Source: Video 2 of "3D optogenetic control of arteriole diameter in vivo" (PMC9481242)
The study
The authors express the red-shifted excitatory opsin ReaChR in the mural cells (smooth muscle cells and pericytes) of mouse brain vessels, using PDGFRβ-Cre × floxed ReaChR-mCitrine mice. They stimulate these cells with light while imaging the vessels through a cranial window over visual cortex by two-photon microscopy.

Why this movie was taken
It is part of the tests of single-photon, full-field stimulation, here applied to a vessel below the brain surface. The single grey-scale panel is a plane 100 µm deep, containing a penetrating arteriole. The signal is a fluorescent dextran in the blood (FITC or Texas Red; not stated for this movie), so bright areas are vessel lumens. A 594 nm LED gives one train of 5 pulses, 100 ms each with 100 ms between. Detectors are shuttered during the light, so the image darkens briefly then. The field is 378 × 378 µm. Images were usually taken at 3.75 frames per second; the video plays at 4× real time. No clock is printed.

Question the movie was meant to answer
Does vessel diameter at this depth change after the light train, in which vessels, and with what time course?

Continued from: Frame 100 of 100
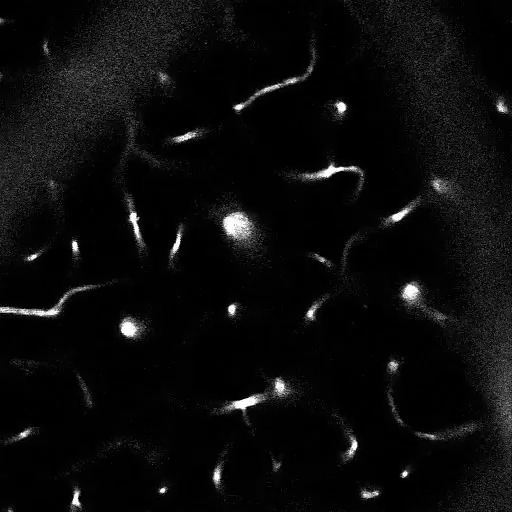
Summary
Surface light should open ReaChR in mural cells and depolarise them, and calcium entry would then make smooth muscle shorten around the lumen. Times assume 7.5 frames per second: dimming recurs every three frames, which fits two 200 ms pulse cycles, and the dimming then lasts about 1 s, as one five-pulse train should. The presumed penetrating arteriole rested at 20.1 µm, varying by 0.3 µm, through a baseline of about 3.5 s. It probably began to narrow during the train, about 0.7 s after light onset (frame 33), and was about 18 µm wide in the first clean image at 1.1 s (frame 36). It went on narrowing after the light to about 15 µm, a quarter below rest, at 3-4 s (frames 50-58). It then reopened quickly, passing half recovery near 4.7 s, and levelled off at about 19 µm, some 6% below rest, to the end at 9.6 s. A compact 12.5 µm round vessel also narrowed, by about a sixth, reaching 10.5 µm near 3.1 s and recovering by about 4.5 s. A tailed 12 µm round vessel did not narrow and was up to 1 µm wider for a few seconds. Capillaries stayed perfused without clear change in width. This fits actomyosin contraction outlasting the light, followed by calcium clearance and relaxation.

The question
Yes. Vessel diameter at this depth changes after the light train, in at least two vessels. Frame 1 shows rest, frame 36 early narrowing, frame 54 the arteriole near its narrowest and frame 80 its near-complete recovery; the compact vessel is narrowest near frame 51 and recovered by frame 62. The response starts within a second, peaks at 3-4 s and is mostly reversed by about 6 s. In other work, optogenetic constriction of cortical smooth muscle also begins within a second to seconds, by 20-40% (PMC10280497). The paper's Video 3, the same field given ten trains, supports light as the cause: both vessels narrow again with the trains, the arteriole to about 70% of rest, and it recovers after the last one. The vessels' identities are inferred from shape, neither recording is an opsin-negative control, and sub-micrometre capillary changes would be missed. Slight depth movement may contribute to the exact sizes.

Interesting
1. The two constricting vessels differ in timing. The arteriole narrows first, more strongly and for longer; the compact vessel starts about a second later and recovers while the arteriole is still tight. It may be a smaller arteriole or a branch with less contractile actin or weaker drive. The difference is moderately sure, its cause is not. Tracing both to the surface, imaging mural-cell calcium and staining α-smooth muscle actin would distinguish these.

2. The tailed round vessel widens by up to 1 µm as the arteriole constricts and returns later. It may be a venule that is passively distended, or the plane may cut it at a different depth. Confidence is low. Fast z-stacks with a non-vascular landmark would separate the two.

3. Capillary brightness shifts without width changes. Part of the branched capillary near the arteriole dims by about a third around peak constriction, while the looping capillary beyond the tailed vessel becomes about a third brighter from about 4 to 6 s. Less arteriolar flow could change how red cells and plasma divide among capillaries, but small depth movement could do the same. Confidence is low. Line scans of red-cell speed and flux before and after light would test it.

